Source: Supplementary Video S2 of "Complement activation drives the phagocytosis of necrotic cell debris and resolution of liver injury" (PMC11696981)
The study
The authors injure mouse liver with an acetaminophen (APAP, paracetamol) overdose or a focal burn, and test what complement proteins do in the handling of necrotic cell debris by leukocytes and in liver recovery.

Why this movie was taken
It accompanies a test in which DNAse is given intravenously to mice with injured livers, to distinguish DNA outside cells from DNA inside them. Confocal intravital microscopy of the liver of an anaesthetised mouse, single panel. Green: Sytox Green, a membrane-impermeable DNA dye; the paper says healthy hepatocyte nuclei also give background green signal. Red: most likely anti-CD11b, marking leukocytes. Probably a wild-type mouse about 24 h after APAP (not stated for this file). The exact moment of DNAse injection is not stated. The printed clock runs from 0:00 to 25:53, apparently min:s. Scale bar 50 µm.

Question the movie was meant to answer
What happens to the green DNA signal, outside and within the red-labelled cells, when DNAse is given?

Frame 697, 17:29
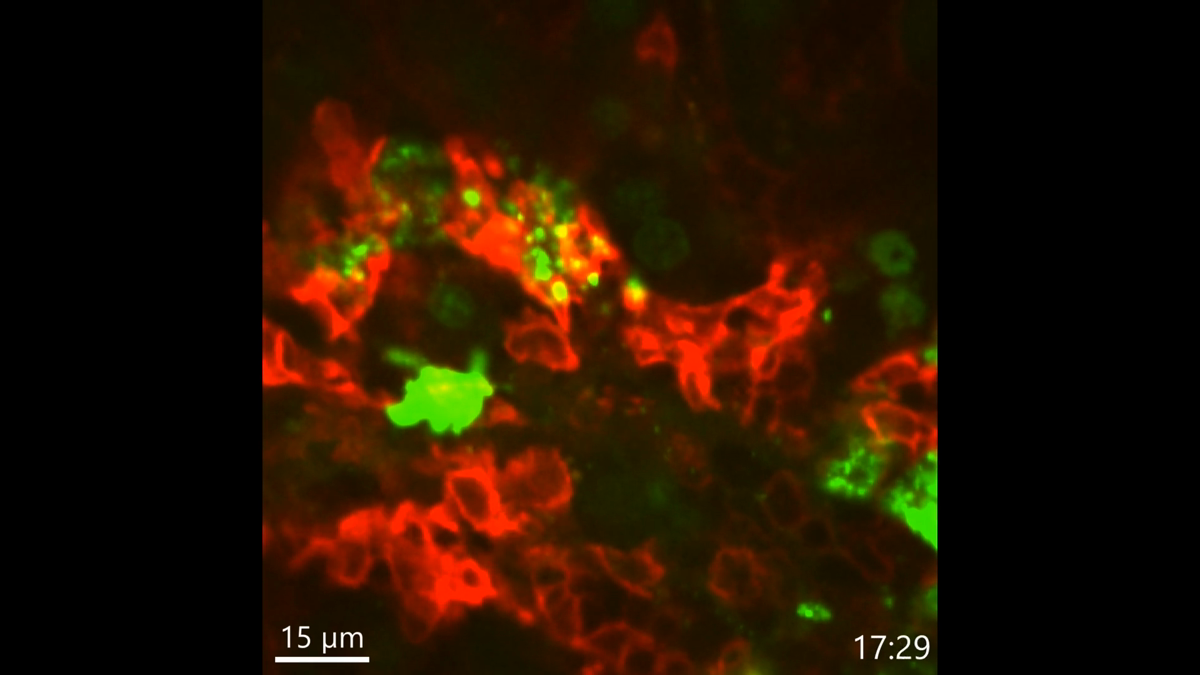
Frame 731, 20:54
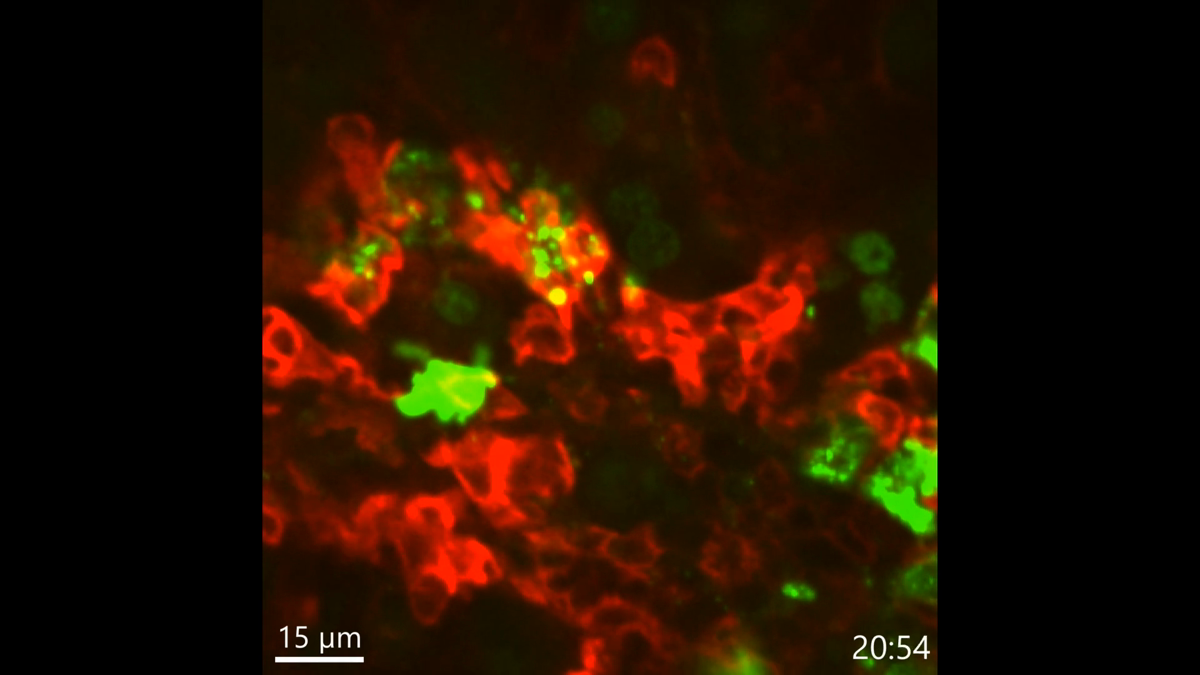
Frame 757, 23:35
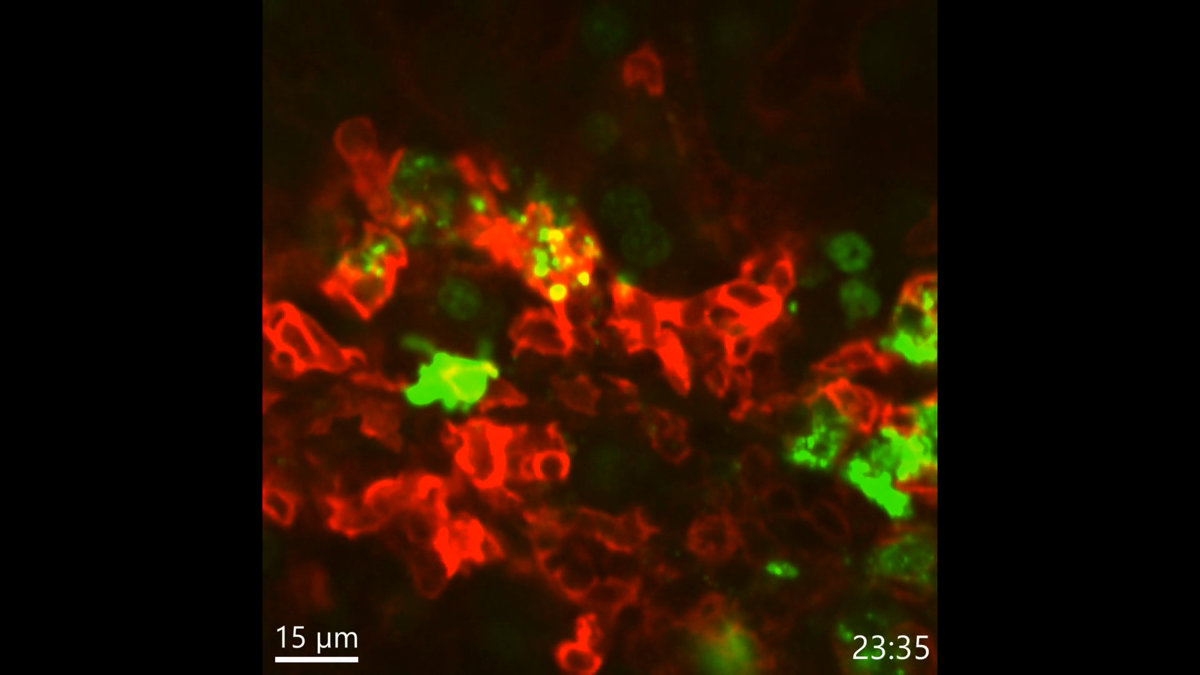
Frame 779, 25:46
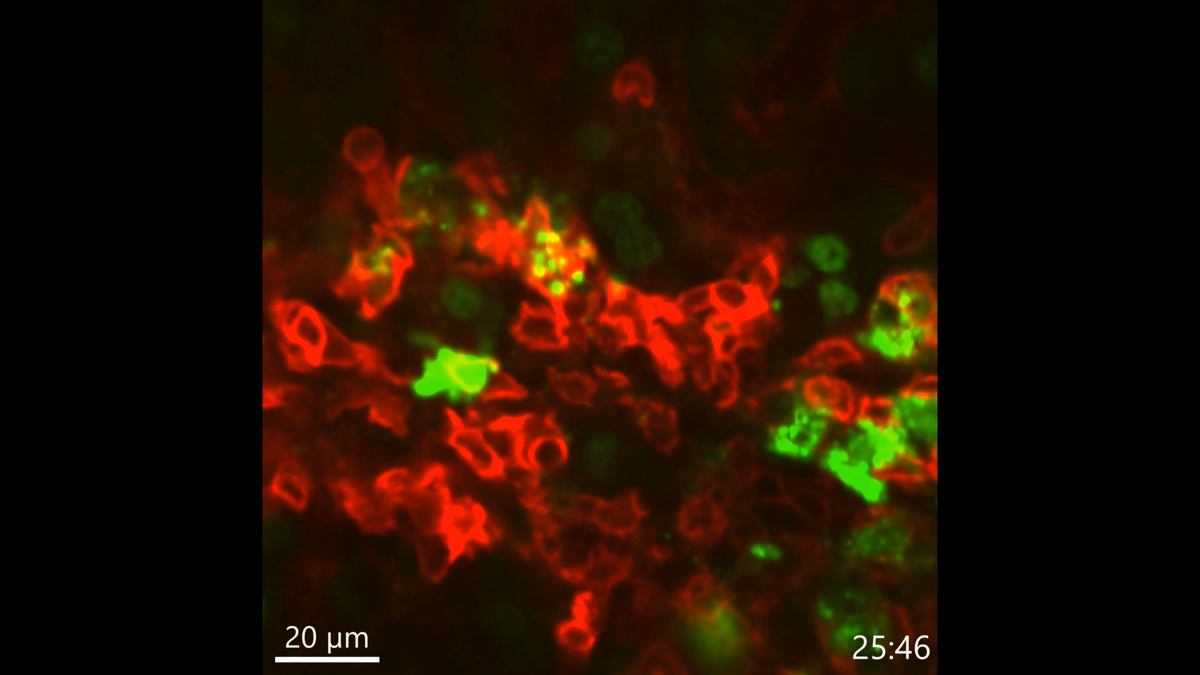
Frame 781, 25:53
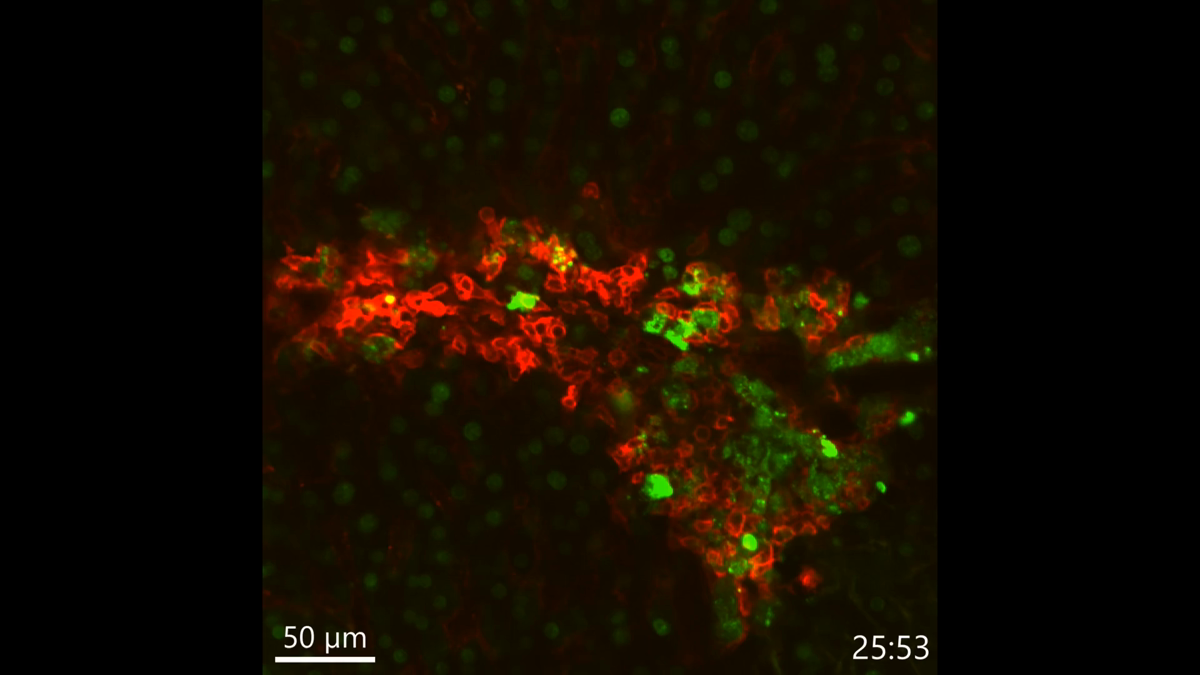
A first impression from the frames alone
DNAse-resistant DNA sits in polygonal, cell-sized blocks that lack a clear CD11b outline. Seen: from 10:11 to 25:46 two neighbouring angular blocks, separated by a narrow dark gap, keep coarse bright granules while strands around them vanish; CD11b-positive cells touch their sides but do not enclose the granular one. Established: Sytox Green is a small molecule and DNAse I a protein of about 30 kDa. Inference: these may be hepatocyte corpses whose membranes admit the dye but not the enzyme, a third pool beside free and engulfed DNA. If so, resistance to DNAse does not by itself show DNA inside leukocytes. Dense packing or histone protection could also explain it.

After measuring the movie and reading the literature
Some enzyme-resistant DNA lacks a leukocyte outline
In one recording of an injured mouse liver given a DNA-cutting enzyme, 5 of 12 stable leftover DNA spots, including one granular clump about 10 µm wide, had no bright leukocyte outline in the imaged plane, but what protects them is unknown.

The tests that would settle the cause cannot be run on this file: it has no protein-sized tracer, membrane or macrophage label, z-stack of the site or untreated time control. The finding therefore stays descriptive, from one mouse, one plane and one recording.

The paper uses DNAse to separate free DNA from DNA inside leukocytes, and reads vesicles surviving in CD11b-positive cells as intracellular. The question is whether DNA also survives without such an enclosure.

In one clear block it does. Its green signal falls from 154 to 104 as overlying strands dissolve, then stays at 95-107 from 11:30 to 23:42 with an almost fixed granule pattern (r 0.97-0.99), while strands beside it vanish in minutes and a far brighter mass dissolves. Saturation, bleaching and drift do not explain this. No ring sector passes the red level that 11 of 12 sectors pass around a known DNA-laden leukocyte cluster.

Across the lesion, 24 residual objects were classed: 12 stable, 6 fading, 6 brightened. Five of the 12 stable ones lack a strong CD11b rim; at other green thresholds it is 5 of 15, 3 of 8 and 2 of 7. Four of those five are small spots, so the granular block is a single example.

Several measurements limit the claim. With a lower red cut-off only 3 of 12 remain rim-free, and the block itself drops out, since 4 of its 12 sectors carry dim red. It is about 10 µm long, not hepatocyte-sized. The neighbouring block is two merged bodies largely bordered by CD11b-positive cells, one still fading. Whether retention is higher on CD11b depends on threshold. Six brightening objects show that focus or dye shifts affect single objects.

Two explanations are about equal for the block: compact chromatin that DNase I handles slowly, or DNA vesicles in a phagocyte with little detectable CD11b, which would leave the authors' logic intact. A membrane passing dye but not enzyme is less likely, since serum nucleases are reported to act within necrotic cells, but it was not tested.

Neither other movie contains DNAse. The paper says 'the bulk' was removed and does not describe the remainder in the passages read; the picture of Supplementary Fig. S3H could not be opened. What is added is a small caution: DNAse survival needs positional evidence too. The authors supply that separately by 3D counting, so their conclusion stands.

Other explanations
1. DNA vesicles in a phagocyte with little CD11b, or poorly reached by antibody, or closed above or below the plane: about 40% for block A. For: leukocyte size, granules around a dark centre, flat plateau, sub-threshold red in 4 of 12 sectors; F4/80-positive cells occur in lesions. Against: no strong rim, no macrophage label, no z-stack.
2. First reader's model, a corpse membrane that admits dye but not enzyme: about 10%. For: straight borders, flat plateau while the neighbour clears. Against: not hepatocyte-sized; PMC8323900 states, citing earlier work, that serum nucleases dissolve DNA within necrotic cells. Untested.
3. Enzyme delivery or exhaustion: about 5%. Against: material next to A clears within minutes and other masses keep falling.
4. Focus, saturation or dye redistribution: about 5% for A; more for individual small spots, as 6 of 24 objects brightened.

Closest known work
Nearest: PMC11696981 (opened), same movie; reports DNAse-resistant DNA in CD11b+ cells. Left as new: only the count of stable residues without a strong CD11b rim (5 of 12, one plane). PMC11294570 (opened), review: DNase 1 prefers naked DNA, actin inhibits and plasmin assists; accounts for partial resistance, no such imaging. PMC4389265 (opened): i.v. DNase in liver under intravital imaging; differs, NETs, and the residue is histones. PMC6115735 (opened): Sytox intravital imaging of APAP liver with Sytox-positive hepatocytes, and DNase treatment; differs, no residue located by cell label. PMC8323900 (opened): nucleases on nuclei and, by citation, within necrotic cells; bears against a simple membrane barrier. PMC10242134: abstract only.

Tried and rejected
Saturation as the cause of A's plateau (at most 11%). Bleaching, gross focus loss, drift. Whole-hepatocyte identity. Adjacent block as unlabelled. A general claim that CD11b does or does not predict retention (threshold-dependent). My earlier count of 15 of 24 CD11b-poor residues: it pooled fading and brightening objects, replaced by 5 of 12 stable. Absence of any CD11b around A: fails the 60 cut-off. Zoomed pass as a repeat. Text pixels in a check discarded.

